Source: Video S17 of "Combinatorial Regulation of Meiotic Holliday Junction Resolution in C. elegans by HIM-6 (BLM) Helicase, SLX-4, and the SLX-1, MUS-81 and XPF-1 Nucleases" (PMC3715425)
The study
The authors use C. elegans mutants lacking DNA-cutting nucleases or a helicase, singly and in combination, to ask how DNA joints formed between chromosomes during meiotic recombination are processed. They combine progeny viability, chromosome staining, recombination mapping and live imaging.

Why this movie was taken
It is one of a set of recordings of wild-type, single-mutant and double-mutant embryos. This embryo is from an xpf-1 single mutant, which lacks the XPF-1 nuclease. Chromosomes are marked by a GFP-tagged histone H2B (his-11::GFP), shown in grey. Embryos were dissected into growth medium, mounted on agarose and filmed on a widefield DeltaVision microscope; time-lapse imaging was focused on a single plane. There is one panel, with a printed clock (minutes, seconds) running from 0' 00" to 39' 40"; the frame count fits about 10 s per frame. The caption gives the period as meiosis I and II. No scale is stated.

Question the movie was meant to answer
How do the chromosomes behave over time in an embryo lacking XPF-1, through the meiotic divisions and afterwards?

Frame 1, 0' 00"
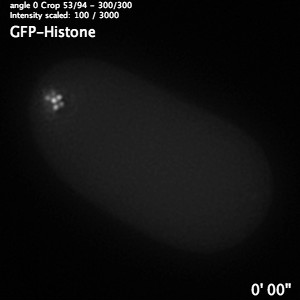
This is a newly fertilised C. elegans egg whose maternal chromosomes have not yet finished meiosis. Normally, six homologous pairs reach this stage as six compact bivalents, each held together by a crossover and sister-chromatid cohesion. A small acentrosomal spindle near the cortex separates homologues in meiosis I and sister chromatids in meiosis II, discarding one set each time into a polar body. The remaining maternal set then forms a pronucleus that meets the sperm's. Separation requires the DNA joints made during recombination to have been resolved; joints left uncut could keep chromosomes tethered as they are pulled apart. XPF-1 is one of several nucleases that might cut them, so this embryo tests whether the others suffice without it.

The embryo appears to be in meiosis I, before anaphase. Histone H2B marks about six compact bodies clustered near one end, probably the future anterior. They could be six bivalents seen roughly end-on, matching the number expected if homologues are linked. However, they also fall into three parallel pairs, so they may instead be the two homologue lobes of three bivalents lying side-on, with the other bivalents outside the single focal plane; the count alone does not settle this. Some bodies are fainter, probably because they lie out of focus. The spindle is unlabelled, and no sperm chromatin is visible, so it may also lie out of focus.

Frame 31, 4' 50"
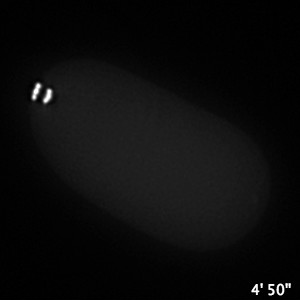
The embryo has entered anaphase I and is pulling homologues apart. For the first two minutes or so the bivalents stay clustered, shifting toward the cortex while their bodies rearrange as if the spindle were turning. By about 2' 30" they again lie in pairs, probably the two homologues of each bivalent, and by 3' 00" three pairs form two facing rows. These rows part by 4' 00" and the gap widens by 4' 50", with one set against the cortex, probably bound for the first polar body, and the other facing the cytoplasm.

In wild-type worms, the spindle shortens and turns end-on to the cortex, separase cuts cohesin between homologues, and microtubules between the sets help drive them apart. The turning array and the separation axis, roughly perpendicular to the cortex, fit that sequence.

No histone-marked bridge or laggard spans the gap, which is as dark as the cytoplasm from about 4' 20", so the joints were probably resolved without XPF-1, presumably by other nucleases. Thin or out-of-plane DNA threads could still escape detection.

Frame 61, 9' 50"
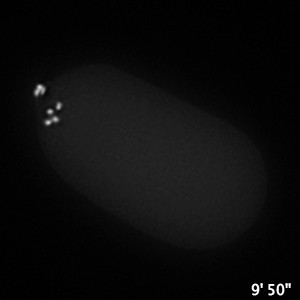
The embryo has finished anaphase I and is probably in prometaphase II. The two chromosome sets keep moving apart until about 8' 00", roughly doubling the distance they had reached at 4' 50", again with no visible histone-marked bridge, so homologue separation looks complete without XPF-1. The outer set comes to lie at or beyond the edge of the cytoplasm by about 8', probably in the first polar body, although the membrane that would prove its extrusion is unlabelled.

The retained set stays compact until about 7' 20", loosens by 9' 00", and by 9' 50" has resolved into four discrete bodies near the cortex. Six sister-chromatid pairs are expected, so others may overlap or lie out of focus. In worms a second acentrosomal spindle assembles around these chromosomes without an intervening S phase or pronucleus; their continued condensation here fits that.

A very faint spot at the opposite end, from about 5' 00" to 7' 20", may be sperm chromatin, which would support calling the meiotic end anterior.

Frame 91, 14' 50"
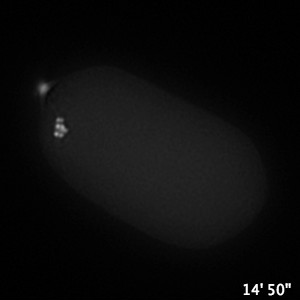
The embryo has gathered its retained chromosomes onto a probable metaphase II plate. The four scattered bodies are still separate at 10' 40", draw together by 11' 30", and from about 13' form a compact stack that persists to 14' 50". Most of the activity is this early congression; afterwards the group mainly tightens and reorients, perhaps as the unlabelled spindle turns.

From 12' 20" several bodies look two-lobed, and by 14' 00" these doublets lie in tiers, with their lobes pointing roughly toward and away from the nearby cortex. Each is probably a sister-chromatid pair still held by the cohesin that escaped cleavage in anaphase I and oriented for separation. No clear gap divides the sets, so anaphase II is not yet evident.

The discarded set stays outside a dark cleft at the cell edge, strengthening the case for an extruded first polar body. Its blur probably reflects leaving focus. No histone-marked thread links it to the retained chromosomes.

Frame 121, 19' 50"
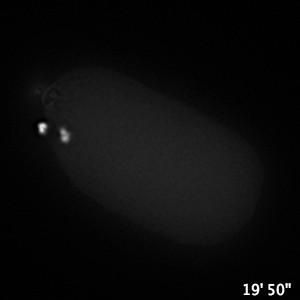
The embryo has carried out anaphase II and is probably extruding the second polar body. The tiered doublets split into two facing rows by 15' 40", supporting their reading as sister-chromatid pairs. A clear gap follows by 16' 30" and keeps widening to 19' 50". In worms, separase now cleaves the cohesin protected during meiosis I, and microtubules between the sets help push them apart.

The outer set crosses to the cell edge and compacts from a curved row into a rounded mass, lying outside the cytoplasm's outline by 19' 50". The haze around it at 18' 10" to 19' 00" could be polar-body cytoplasm or defocused chromatin. The retained set stays just inside the cortex, condensed, with no pronucleus yet.

No histone-marked bridge or laggard joins the sets, so sisters, like homologues, appear to separate cleanly without XPF-1, within the limits of one focal plane. The first polar body's signal fades, probably because it drifts out of focus.

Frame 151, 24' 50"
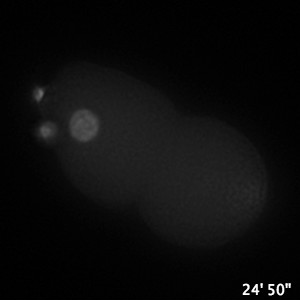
The embryo has left meiosis and is building its maternal pronucleus. The retained chromosomes loosen at 20' 40", merge into a smooth oval by 21' 30" and round up by 22' 20", so most decondensation takes under two minutes. Falling Cdk1 activity probably lets a nuclear envelope assemble, and import then swells the nucleus, which keeps growing and shifts slightly inward. H2B dims as chromatin spreads, but only until about 22' 00"; after that it holds and then brightens slightly while the nucleus enlarges, so histone import probably keeps pace. By 24' 50" it looks mottled, perhaps from early recondensation or a focus change. A single pronucleus with no visible micronucleus supports clean segregation without XPF-1.

The second polar body's chromatin stays condensed and sharp until about 24' 00", then blurs by 24' 20" as the first polar body sharpens, so that change is probably focal.

From about 22' 40" the cortex indents posterior to mid-embryo, and by 24' 50" a deepening pseudocleavage furrow has shifted forward by about a tenth of the embryo's length. In worms this furrow marks the edge of the contractile actomyosin cap and travels with it toward the middle of the cell as polarity is established [PMC6053242]; its forward movement supports the meiotic end as anterior. A faint glow at the opposite pole, from about 23' 30", may be the sperm pronucleus out of focus, but it is not clearly visible.

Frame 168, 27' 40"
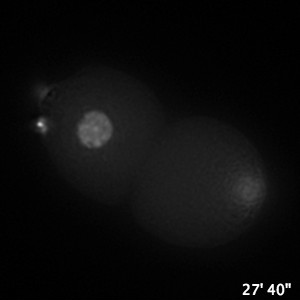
The embryo is enlarging its maternal pronucleus and probably starting to recondense the chromatin inside it for first mitosis. H2B resolves into progressively coarser patches, clear from 25' 50" through 27' 40". Because the nuclear edge stays sharp, this favours early prophase condensation over the focus change considered earlier. In worms, pronuclei replicate their DNA before this stage, but H2B cannot show that. Continued swelling fits nuclear import. The pronucleus also drifts inward by about a third of its diameter, mostly after 26' 50", probably the slow start of its migration toward the posterior.

The pseudocleavage furrow keeps deepening until about 27' 10" and edges forward to the middle of the embryo, then holds, rounding the anterior half, as expected when cortical actomyosin contractility is concentrated there.

At the opposite pole, a faint haze strengthens by 27' 40" into a rounded glow, probably the sperm pronucleus still below or above focus. Brightening may reflect expansion, histone loading or movement toward focus. It supports that end as posterior. The maternal pronucleus remains single, with no visible micronucleus; the polar bodies' changes are probably focal.

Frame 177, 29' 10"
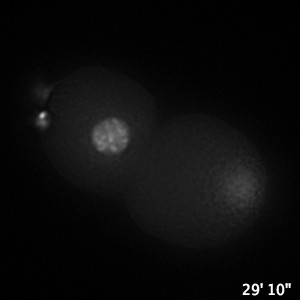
The maternal pronucleus continues its migration toward the posterior. It advances fairly steadily by nearly half its diameter, toward the furrow and the presumed sperm pronucleus, while the polar bodies stay at the anterior cortex. In worms, dynein on the nuclear envelope hauls the maternal pronucleus along microtubules from the sperm centrosomes, and cytoplasmic flow driven by the contracting cortex may help early on. Neither is labelled here.

Inside, H2B-marked chromatin sharpens into short, brighter, thread-like patches, clearest at 29' 10", supporting continuing prophase condensation. The round, sharp boundary suggests that the envelope remains intact, and no micronucleus is visible, so entry into the first mitotic cycle appears to proceed without XPF-1.

The pseudocleavage furrow persists, deepest at about 28' 40". The posterior glow fades and returns, becoming more diffuse; since the polar bodies also change sharpness, this is probably focal and cannot show whether the sperm pronucleus is moving.

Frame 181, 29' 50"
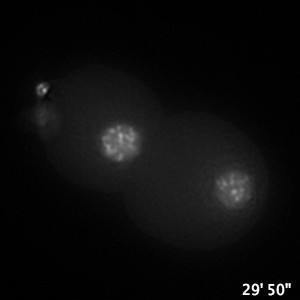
The focal plane now passes through the sperm pronucleus, confirming that the posterior glow was a nucleus out of focus. Its appearance between 29' 20" and 29' 40" is mainly a focus change, because the two polar bodies swap sharpness at the same moment. The embryo therefore has one pronucleus at each end, nearly equal in size, and both contain H2B-marked chromatin in short, bright clumps and threads. Their similar condensation suggests that maternal and paternal genomes are in prophase together, as expected when a shared cytoplasm supplies the same cell-cycle kinases to both.

The maternal pronucleus advances by about another third of its diameter toward its partner, perhaps slightly faster than before, fitting dynein-driven transport along sperm-centrosome microtubules. The sperm pronucleus stays near the posterior cortex; its small apparent shift could be focal. The pseudocleavage furrow persists. Both nuclei look single and round with no visible micronucleus, consistent with clean maternal segregation without XPF-1.

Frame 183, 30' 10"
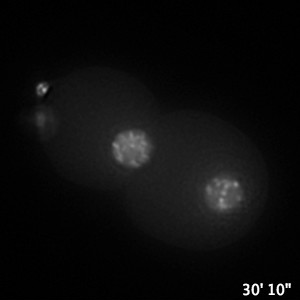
Both pronuclei are now moving toward each other. The maternal pronucleus speeds up, covering about a third of its diameter in 20 s, a distance that took it 40 s just before, and reaches the level of the pseudocleavage furrow, so the gap between the nuclei shrinks by roughly a quarter. This fits dynein-driven transport along sperm-centrosome microtubules that is gaining force as it nears them.

The sperm pronucleus leaves the posterior cortex, ending about a sixth of a diameter closer to its partner. The polar bodies hold position and focus, so this is real movement, and the small shift I called possibly focal may have been its start. It swings first to one side, then back past its starting line while advancing. Its attached centrosomes are probably being tugged unevenly by microtubules reaching the cortex or cytoplasm, though neither is labelled.

Chromatin in both nuclei remains clumped and thread-like within sharp outlines, so prophase continues, probably with envelopes intact. The changing clump pattern may reflect rotation or a different optical slice rather than further condensation.

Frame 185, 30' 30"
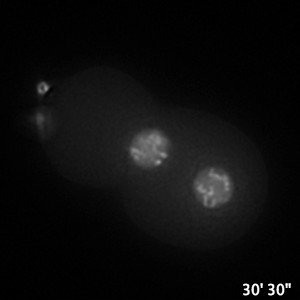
The maternal pronucleus has entered the fast phase of its migration. It moves only about a tenth of its diameter in the first 10 s, then about a third in the next 10 s, carrying its centre through the neck of the pseudocleavage furrow while staying round. In worms, the pronucleus speeds up once microtubules from the sperm centrosomes are engaged by dynein on its envelope, a likely cause here. The gap between the nuclei nearly halves.

The sperm pronucleus advances about a third of its own diameter, first veering sideways, then heading more directly inward. That wandering again suggests uneven pulling on its centrosomes.

Chromatin in the sperm pronucleus now appears as distinct curved threads, many near the nuclear edge at 30' 30", so individual chromosomes are probably becoming distinguishable in prophase; rotation or a different optical slice explains part of the pattern change. The furrow looks slightly shallower on one side, perhaps beginning to relax.

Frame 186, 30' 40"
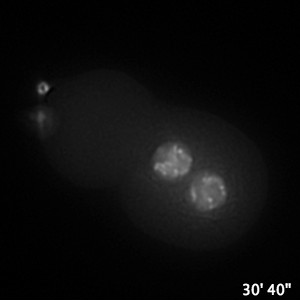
The maternal pronucleus makes its fastest run so far, covering about 0.6 of its diameter in 10 s, roughly twice its previous step, and moving past the furrow neck into the posterior half. If the embryo is the usual 50 µm or so long, that is about 0.5 µm/s, a plausible speed for dynein on the envelope hauling it along sperm-centrosome microtubules. It probably accelerates because more motors engage denser microtubules near the centrosomes.

The sperm pronucleus shifts only about a sixth of its diameter, mostly sideways, so its partner closes most of the gap, now about a quarter of a nuclear diameter. The pronuclei are nearly touching but have not visibly met.

Both nuclei stay round and sharply bounded, so their envelopes are probably intact. The sperm pronucleus now shows H2B mainly as spots and short segments near its edge; rotation or a different optical slice probably explains losing the earlier loops, rather than decondensation.

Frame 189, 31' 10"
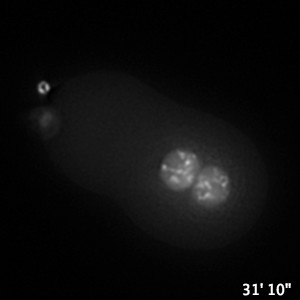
The two pronuclei have met in the posterior half of the embryo. Their edges appear to touch by 31' 10", though a slight separation in depth could be hidden. After its fast run the maternal pronucleus slows sharply, to roughly a tenth of its diameter per 10 s, speeding up slightly in the last step. It has probably reached the centrosomes beside the sperm pronucleus, leaving dynein little microtubule length to travel. The sperm pronucleus wavers in place until 31' 00", then swings about a fifth of its diameter, mostly sideways, against its partner, so both contribute to the final contact.

Chromatin in both nuclei forms distinct threads and short rods, clearest from 31' 00", indicating later prophase. Each keeps a round outline, so the genomes are adjacent but probably still in separate envelopes.

The pseudocleavage furrow becomes clearly shallower on both sides, confirming that it is relaxing. In worms, cortical contractility subsides around pronuclear meeting. These steps therefore proceed without XPF-1.

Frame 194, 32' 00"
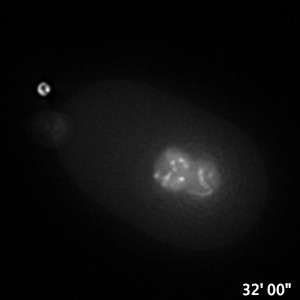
The joined pronuclei press together and probably begin centration, the move back toward the embryo's middle that positions the first spindle. Their centres draw closer, most clearly from 31' 50", and the gap between their outlines gives way to a broad junction, though some overlap in depth is possible. The pair shifts slightly anteriorly and tilts, the sperm pronucleus moving more. A bright H2B spot at the maternal pronucleus's anterior edge turns the same way, suggesting that the pair rotates together. In worms, dynein pulling on centrosomal microtubules drives both movements; the centrosomes are unlabelled here.

H2B resolves into longer rods, including curved ones in the sperm pronucleus, fitting late prophase. A thread from the maternal edge spot persists until 31' 50", so it is probably a real chromosome segment. The nuclear signal remains confined, so the envelopes are probably largely intact.

The pseudocleavage furrow is gone by about 31' 40". As it relaxes, the embryo rounds into a shorter, smooth oval: its anterior edge draws back by several per cent of the embryo's length, away from the polar bodies, which stay put, while the posterior end does not move. The cell is probably pulling off the unlabelled eggshell at the anterior as its two-lobed shape relaxes.

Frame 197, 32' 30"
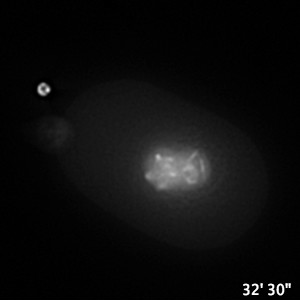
The joined pronuclei continue centration and are turning as a unit. They shift about a quarter of a nuclear diameter toward the embryo's middle, mostly between 32' 10" and 32' 20", while the line joining them swings away from the embryo's long axis. In worms, the two centrosomes sit on opposite sides of the junction, so this turn would bring the future spindle toward the long axis; dynein pulling on their microtubules is the usual driver, though neither is labelled here.

H2B still marks long rods in the sperm pronucleus, consistent with late prophase. The maternal pronucleus loses its rounded bulge by 32' 30" and becomes angular, with bright chromatin at its corners. Its envelope is probably being deformed, by microtubule pulling or by weakening as Cdk1 rises, but tilt through the focal plane could contribute. The maternal chromosomes' contrast also drops, but H2B stays concentrated around both chromosome sets, so this does not establish envelope breakdown, and the genomes have not clearly mixed.

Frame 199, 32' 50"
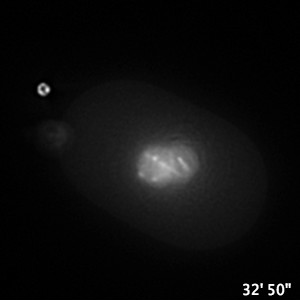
The joined pronuclei have nearly completed centration. The pair moves another quarter of a nuclear diameter anteriorly, somewhat more in the first 10 s than the second, and now lies close to the embryo's middle, while the polar bodies stay put. The slowing is slight, but it would fit dynein forces balancing as microtubule lengths even out. The line joining the nuclei keeps turning at about the same slow rate as before, by roughly 10° in 20 s, and now lies about 30° from the embryo's long axis, so rotation is still well short of complete.

The maternal pronucleus is rounded again by 32' 50", so its angular shape was transient and probably reflected optical slice or brief deformation, not progressive envelope weakening. H2B remains confined to two lobes, without visible envelope breakdown.

The sperm chromosomes are distinct long rods at 32' 40", consistent with late prophase; fewer appear at 32' 50", probably because rotation or focus carries them out of plane. A blurred H2B line seems to cross the nuclear junction, but overlap in depth could produce this without the genomes mixing.

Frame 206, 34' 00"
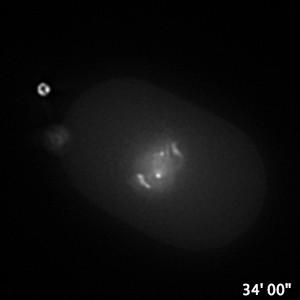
The joined pronuclei have very probably undergone nuclear envelope breakdown, taking the embryo into prometaphase of its first mitosis. The diffuse H2B inside them stays bright until about 33' 40", then fades steeply by 34' 00", while the chromosomes remain bright. The sharp polar body keeps its focus, so unbound histone is probably leaking into the cytoplasm through a failing envelope, rather than the nuclei moving out of focus. In worms, rising Cdk1 and Polo-like kinase activity dismantle nuclear pores and lamina at this stage; the envelope is unlabelled here.

The pair also keeps turning, mostly from 33' 30", until the line through it lies roughly across the embryo's long axis. Rotation, incomplete at 32' 50", now seems nearly finished, which should place the unlabelled spindle poles along the anterior–posterior axis.

Condensed rods lie at opposite ends of the group, with spots between, so no metaphase plate is visible yet. The two-lobed outline blurs, but one focal plane cannot show whether the genomes have mixed.

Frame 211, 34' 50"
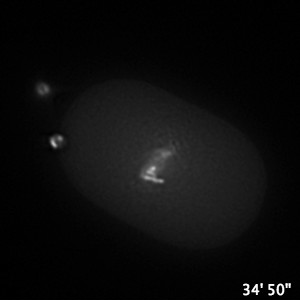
The embryo is in prometaphase, and its spindle is probably beginning to gather the chromosomes toward a first metaphase plate. The diffuse H2B around them keeps fading while the rods stay bright through 34' 30", with the polar bodies holding focus, which strengthens the case for envelope breakdown and gives spindle microtubules access to the chromosomes.

Until then, condensed rods remain at opposite ends of the group, shifting and changing orientation, probably as microtubules capture them. From 34' 40" the chromosomes appear drawn into a narrower, bent band across the embryo's long axis, as expected if the unlabelled poles lie along that axis. The polar bodies swap sharpness by 34' 50", so part of this apparent compaction could be a different optical slice. One rod still projects toward the posterior, so alignment looks incomplete. In worms, holocentric chromosomes attach along their length, so such a rod probably still has to turn into the plate.

No separation of sisters is visible, and maternal and paternal chromosomes can no longer be told apart.

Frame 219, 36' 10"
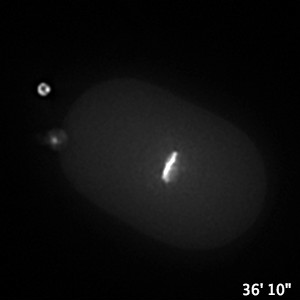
The embryo has completed chromosome congression and reached metaphase of its first mitosis. At 35' 00" rods and end-on spots still look scattered, so the narrowing I described at 34' 50" was at least partly a different optical slice. By 35' 20" most chromosomes are drawn into a ragged band with one body outside it; by 35' 40" the band is tighter, and by 36' 00" it is a straight plate nearly perpendicular to the long axis. One polar body stays sharp from 35' 00", so this later alignment is real. Kinetochore–microtubule attachments probably drive it, with the chromosomes' stacking explaining the stronger H2B signal.

The plate also edges posteriorly, most in the last 10 s, to just beyond mid-embryo. In worms, stronger posterior cortical pulling displaces the spindle; this may be its start.

No unaligned chromosome or sister separation is visible, so congression appears normal without XPF-1, though faint haze beside the plate could hide out-of-plane material.

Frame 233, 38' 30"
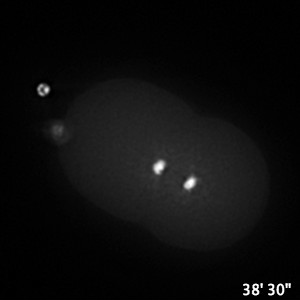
The embryo has gone through its first mitotic anaphase and begun cytokinesis. The metaphase plate is still single at 36' 40", but by 36' 50" it has split into two parallel rows, as expected when separase cleaves the cohesin joining sisters. The sets part fastest in the first minute, then slow, ending roughly a sixth of the embryo's length apart. In worms, cortical dynein pulling on the spindle poles largely drives this separation.

The chromosome group also moves posteriorly, reaching furthest at about 37' 50" and recoiling partway by 38' 20", so it ends behind mid-embryo. Meanwhile the sets rock from side to side between 37' 20" and 37' 50", reversing with each 10 s step, the posterior set swinging most, while the polar bodies stay still. In worms the spindle makes such transverse oscillations as strong cortical pulling, greater at the posterior, displaces it [PMC13340844]. The spindle is unlabelled, and 10 s steps are too coarse to give the period.

Both rows look kinked or forked at 37' 20" to 37' 40", then shorten into bright ovals by 38' 10", as in late anaphase clustering; no decondensation is visible yet.

The cortex starts indenting by 38' 10", and by 38' 30" furrows on both sides converge between the sets. Unlike the pseudocleavage furrow, this is probably true cytokinesis, guided by asters and midzone.

No H2B-marked bridge or laggard is visible, so sisters appear to separate cleanly without XPF-1, within one focal plane.

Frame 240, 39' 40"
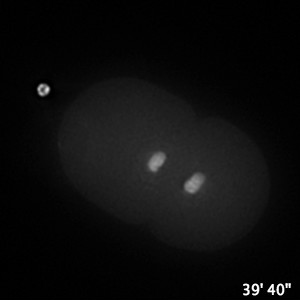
The embryo is in telophase, rebuilding a daughter nucleus around each chromosome set while cytokinesis continues. The compact H2B-marked ovals enlarge and dim, most clearly between 38' 50" and 39' 10". The outer polar body stays sharp, so this is probably decondensation rather than defocus. As after meiosis, falling Cdk1 activity probably lets envelopes re-form and import begin. By 39' 40" the posterior set looks two-lobed and the anterior one notched. Separate maternal and paternal territories could produce this, as could uneven expansion.

The sets drift about a quarter further apart, probably through residual spindle elongation. The furrow becomes a sharp notch but its outline deepens little; in worms, closely apposed membranes ingress beyond the notch, and they would be unlabelled here. Its posterior position foreshadows a larger anterior cell, but completed division is not visible.

No H2B-marked bridge or micronucleus appears, so this embryo reaches first mitotic exit without visible missegregation despite lacking XPF-1. Other nucleases probably suffice, although one plane could miss fine threads.

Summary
The egg halves its maternal genome twice on small cortical spindles, then combines the remaining set with the sperm's genome for mitosis. Starting from a cluster of about six visible bodies, bivalents or their homologue lobes, homologues begin to part at about 3' 10" and keep moving apart until about 8' 00". Retained chromosomes stay condensed, align by about 13', and sisters separate from 15' 40". The discarded sets end up outside the cytoplasm, as polar bodies.

The remaining set decondenses into one maternal pronucleus at 20' 40" to 22' 20". A pseudocleavage furrow forms behind mid-embryo from about 22' 40", moves forward to the middle while deepening until about 28' 40", and is gone by 31' 40", as the anterior cortex draws back from the polar bodies. Chromatin recondenses in both pronuclei; the maternal one migrates posteriorly, accelerating from about 30' 00" and fastest at 30' 30" to 30' 40", and they meet by 31' 10", probably drawn by dynein on sperm-centrosome microtubules. The pair centres and rotates until diffuse H2B escapes around 33' 40" to 34' 00", indicating probable envelope breakdown. Chromosomes form a plate by 36' 00" and split by 36' 50"; the separating sets rock from side to side and move behind mid-embryo. Furrows appear by 38' 10", and decondensing daughter nuclei are present at 39' 40", before completed division is visible.

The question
In this embryo lacking XPF-1, chromosomes pass through both meiotic divisions and the first mitotic anaphase without visible defects. No H2B-marked bridge or laggard appears in anaphase I (3' 10" to 8' 00"), anaphase II (15' 40" to 19' 50") or mitosis (36' 50" to 39' 40"). The single maternal pronucleus at 24' 50", without a visible micronucleus, agrees.

The paper's companion recordings make this absence meaningful. In its wild-type embryo the gap between separating sets is equally clear in anaphase I and mitosis, whereas in its [mus-81; xpf-1] embryo H2B-marked material lies between the sets early in anaphase I. DNA bridges within bivalents of that double mutant are known from fixed oocytes [PMC3715453]. So MUS-81, probably with other nucleases, appears able to cover for XPF-1. The answer remains partial: each recording shows one embryo in one plane, and fine DNA threads could escape detection.

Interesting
1. The outer, probably first, polar body keeps compact H2B, often ring-like, from about 29' 50" to 39' 40", while the embryo's chromatin cycles. The wild-type recording's polar body also stays compact but shows no clear hole. Its chromatin may be arrested, perhaps without a functional envelope. Confidence is moderate for persistence, but low for the hollow shape, which could be optical. Z-stacks with lamin or nucleoporin markers would test this, including in wild type.

2. The telophase daughter nuclei look two-lobed posteriorly and notched anteriorly at 39' 40". A two-lobed posterior nucleus also appears in the wild-type recording, so this is probably not an effect of losing XPF-1. Spatial separation of parental chromatin until the four-cell stage has been reported in worms (Bolková and Lanctôt 2016, cited in PMC7544505), which could produce this. Confidence is low to moderate, because uneven expansion could look alike. Differently tagged maternal and paternal histones would distinguish these.

3. The sperm pronucleus veers sideways as it leaves the cortex, at 30' 00" to 30' 30". Uneven pulling on its two centrosomes may cause this. The motion is fairly certain, the cause a guess. Tubulin and centrosome markers, with partial dynein or cortical force-generator depletion, would test it.

